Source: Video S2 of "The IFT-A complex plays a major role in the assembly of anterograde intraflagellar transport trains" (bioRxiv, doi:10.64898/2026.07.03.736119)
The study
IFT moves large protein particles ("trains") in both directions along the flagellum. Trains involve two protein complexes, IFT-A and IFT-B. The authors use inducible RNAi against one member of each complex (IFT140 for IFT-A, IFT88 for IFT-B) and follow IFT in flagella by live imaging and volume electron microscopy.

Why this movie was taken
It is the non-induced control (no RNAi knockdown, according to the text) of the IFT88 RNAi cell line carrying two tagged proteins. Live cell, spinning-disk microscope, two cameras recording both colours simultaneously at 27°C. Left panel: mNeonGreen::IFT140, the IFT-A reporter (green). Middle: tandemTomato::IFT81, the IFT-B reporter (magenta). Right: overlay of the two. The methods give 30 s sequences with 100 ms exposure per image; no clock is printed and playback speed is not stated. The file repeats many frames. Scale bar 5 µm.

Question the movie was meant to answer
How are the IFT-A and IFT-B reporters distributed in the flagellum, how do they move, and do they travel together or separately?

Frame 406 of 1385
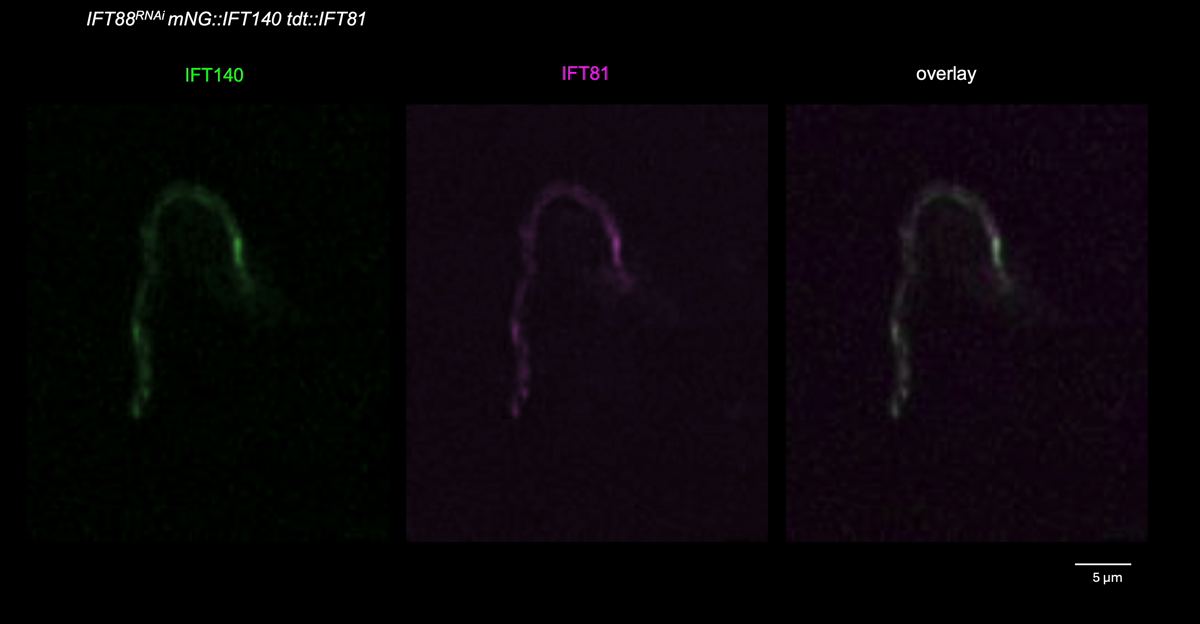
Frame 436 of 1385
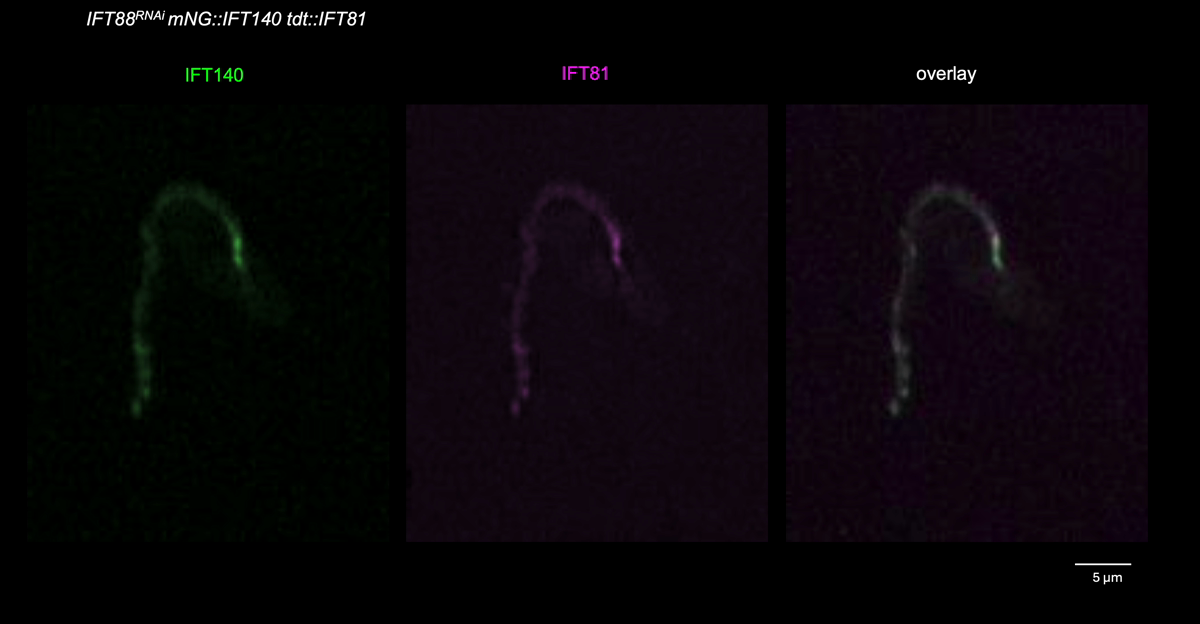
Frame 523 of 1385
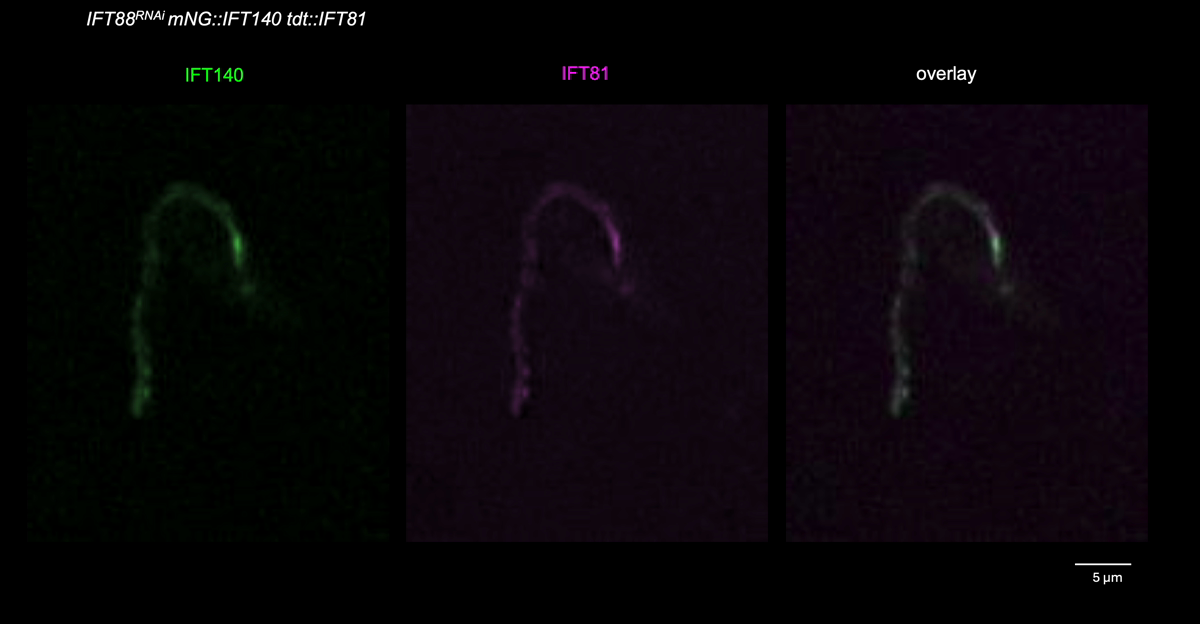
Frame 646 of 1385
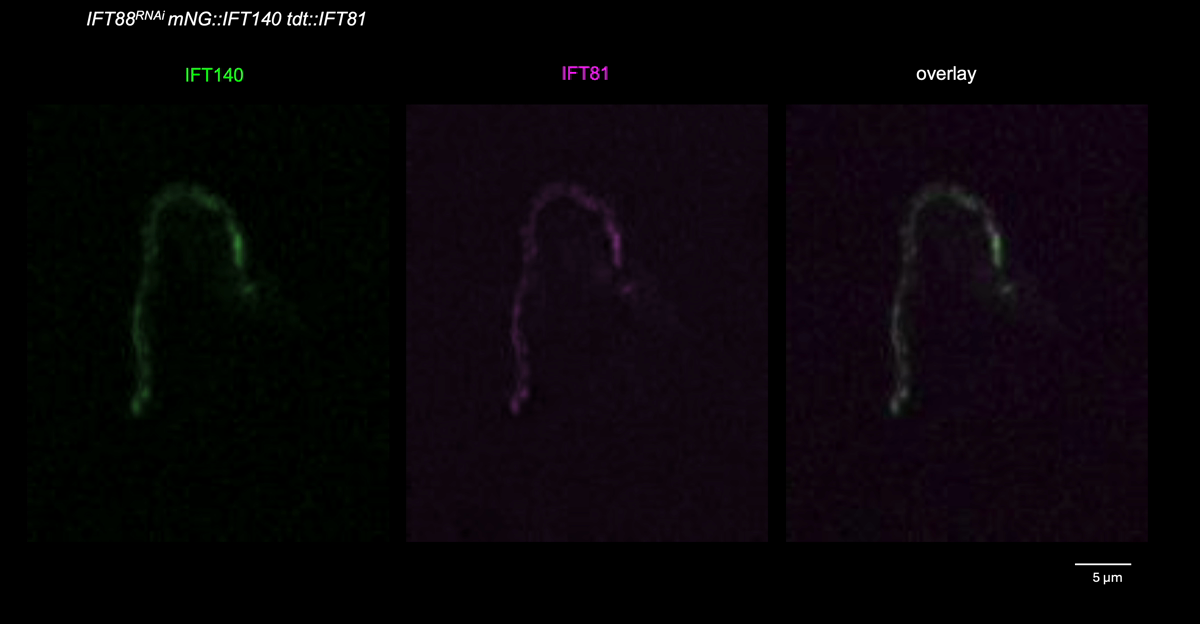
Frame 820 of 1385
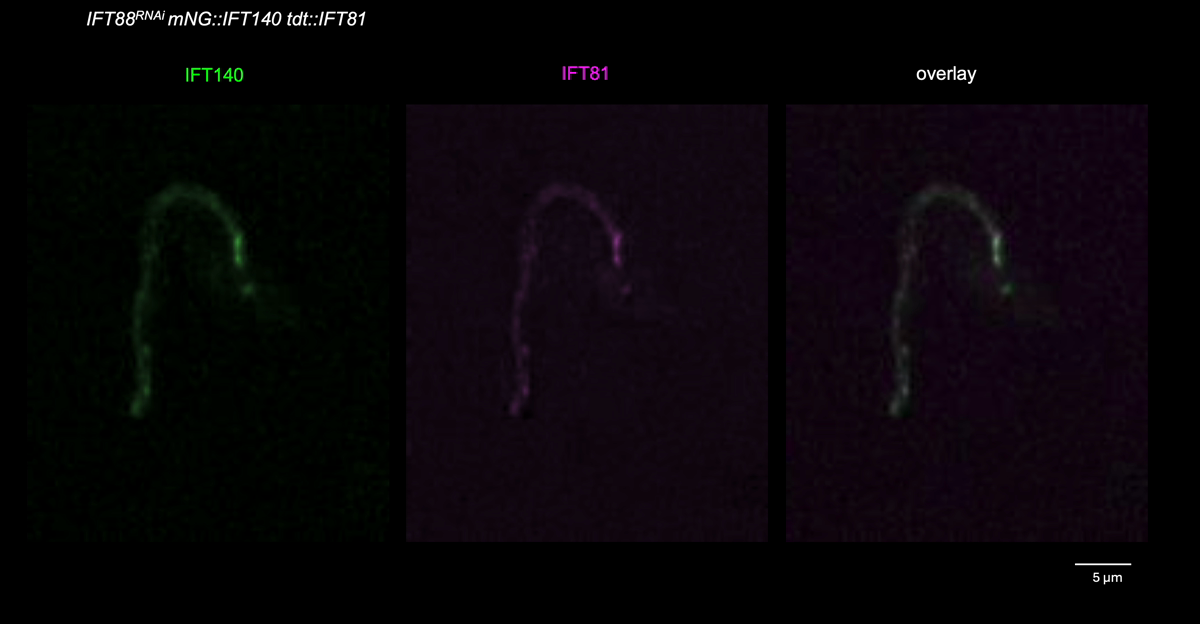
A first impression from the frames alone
The base empties in large clusters and refills slowly, perhaps at similar intervals. Seen: the base spot stretches toward the bar and almost disappears around frames 406-436, is about half refilled by 523 and clear again by about 646-696. It streaks into the gap more weakly around 890-928, and empties again around 1315-1354, when the near end of the bar lengthens. Both reporters take part. Inference: this looks like loading followed by release of a large cluster. The three events lie roughly 450 frames apart, but weaker dimming or streaking near 109, 735 and 1072 does not fit a clean rhythm, so periodicity is only a possibility.

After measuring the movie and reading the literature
One large train can half-empty the flagellum base
In one trypanosome out of five measured, the store of transport proteins at the foot of the flagellum lost about half its glow twice as a bright cluster moved out into the flagellum; the first loss was refilled over several seconds, and there is no reliable rhythm.

IFT trains assemble from proteins held at the base of the flagellum. The first reader thought this base store empties in large clusters and refills slowly, perhaps rhythmically. In this cell two of the three emptyings hold; the rhythm does not. Two limits come first: no basal-body marker is present to exclude focus changes, and the same analysis found no comparable loss in four other cells of Videos S1 and S3 (minimum 0.74-0.92 of trend, against 0.46-0.49 here).

I traced the flagellum, made kymographs in both colours and measured the base spot against its surroundings. At frames 395-450 the base loses 51% of its IFT140 signal and 58% of its IFT81 signal, while one bright streak leaves it, crosses the dim gap and joins the bar. In green, base loss (2192), gap gain (1944) and later near-bar gain (1865) nearly match; in red the gap gain matches (1776 for 1885) but the near bar gains only 160. Cell body and remaining flagellum do not dim, which argues against focus, but the spot also widens, which would fit some defocus. A second loss (47-53%) with a streak comes at 1310-1350, with a poorer match, and the movie ends before refill. At 890-930 there is a streak but only an 11-17% dip, within scatter.

About eight streaks leave the base, picked by eye, and two take about half of it. At the five smallest the base change is mixed, and at two it is higher afterwards. Whole-trace correlations are weak. On an assumed 30 s clock the first large streak moves at about 2.1-2.35 um/s, near the paper's mean, though the eight range from 1.19 to 2.5. The base refilled once, over roughly 4-6 s, and then stayed full for long, so fullness does not simply trigger release. Autocorrelation is not convincingly above noise (p = 0.43 green, 0.069 red).

The best explanation, inferred, is that an unusually large train or tight convoy takes half of a small pool. The paper's electron microscopy trains range from under 100 nm to about 3 um. What triggers release and what refills the base are untested.

The passages read and Figs 2, 4 and 5 contain no base intensity measurement. The phenomenon is known: in Chlamydomonas one bright departing train lowers the pool by about 13-16% and a bleached pool recovers in 3-10 s. What is left as new is the large fraction, in both complexes, in one trypanosome. Raw traces from many cells with a basal-body marker would settle it.

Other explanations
1. Focus loss or tilt of the base as sole cause (about 12%). For: no static marker, the spot widens, both colours move together. Against: light appears in the gap and travels outward, in matched amount at event 1; cell body and flagellum do not dim. Event 3 is more exposed to this rival than event 1.
2. Bleaching (under 1%). It is smooth and stronger in red; the first loss reverses.
3. Compression or frozen-frame artefact (about 3%). Frozen parts lie outside the events; both panels show the streak.
4. Periodic load-and-release (about 3%). Two strong events, the middle one not an emptying, autocorrelation not above noise in green and marginal in red.
5. Convoy of ordinary trains instead of one long train (about 30% within the main explanation); resolution cannot separate them.
6. Incoming retrograde trains explain part of the refill: not testable, the bright bar hides arrivals.

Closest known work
PMC5451262 (Wingfield et al. 2017 eLife; opened): nearest. In Chlamydomonas one departing train lowers the basal body pool by 16.1% (KAP-GFP, n=18) or 12.7% (NG-IFT54, n=20) for bright trains and an estimated 5-10% for dim ones; the bleached pool recovers in 3-10 s. Same: departure-linked loss, bright and dim trains, refill in seconds. Left as new: T. brucei, IFT-A and IFT-B together, and a 47-58% loss, in 2 events of 1 cell. It also describes Buisson et al. 2013 (T. brucei IFT52-GFP FRAP: bleached base partly recovers after a gap in traffic; original not opened) and cites Ludington et al. 2013, 'Avalanche-like behavior in ciliary import' (not opened).
PMC11970479 (Mitra et al. 2025; opened in part): stepwise assembly at the C. elegans base; no such departure in the passages read.
PMC4003483 (Huet et al. 2014; opened in part): base pool and trains in live T. brucei; no base intensity dynamics in the passages read.
Araujo Alves et al. 2025 JCB (proximal trypanosome flagellum), cited by the preprint, was not found by search and is unread; it could contain similar data.

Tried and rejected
Rhythm: not above AR(1) noise in green (p = 0.43), marginal in red (0.069). General base/gap/bar coupling: only weak correlations, so the link rests on the large events. Per-streak base change: mixed sign in the five smaller streaks. Exponential refill time: unconstrained in green (736 +/- 838 frames), poor in red (207 +/- 105). Gaussian shape control for focus: inconclusive, width limit reached. Emptying in four other cells: none below 0.74 of trend. Event 2 as an emptying: rejected. Exact clock: only about 216-257 distinct images or changes countable in the kept frames, against 300 expected, so seconds are approximate. A first script for the other movies ran out of memory and was redone. Not run: basal-body focus control (no marker); raw data (not available).

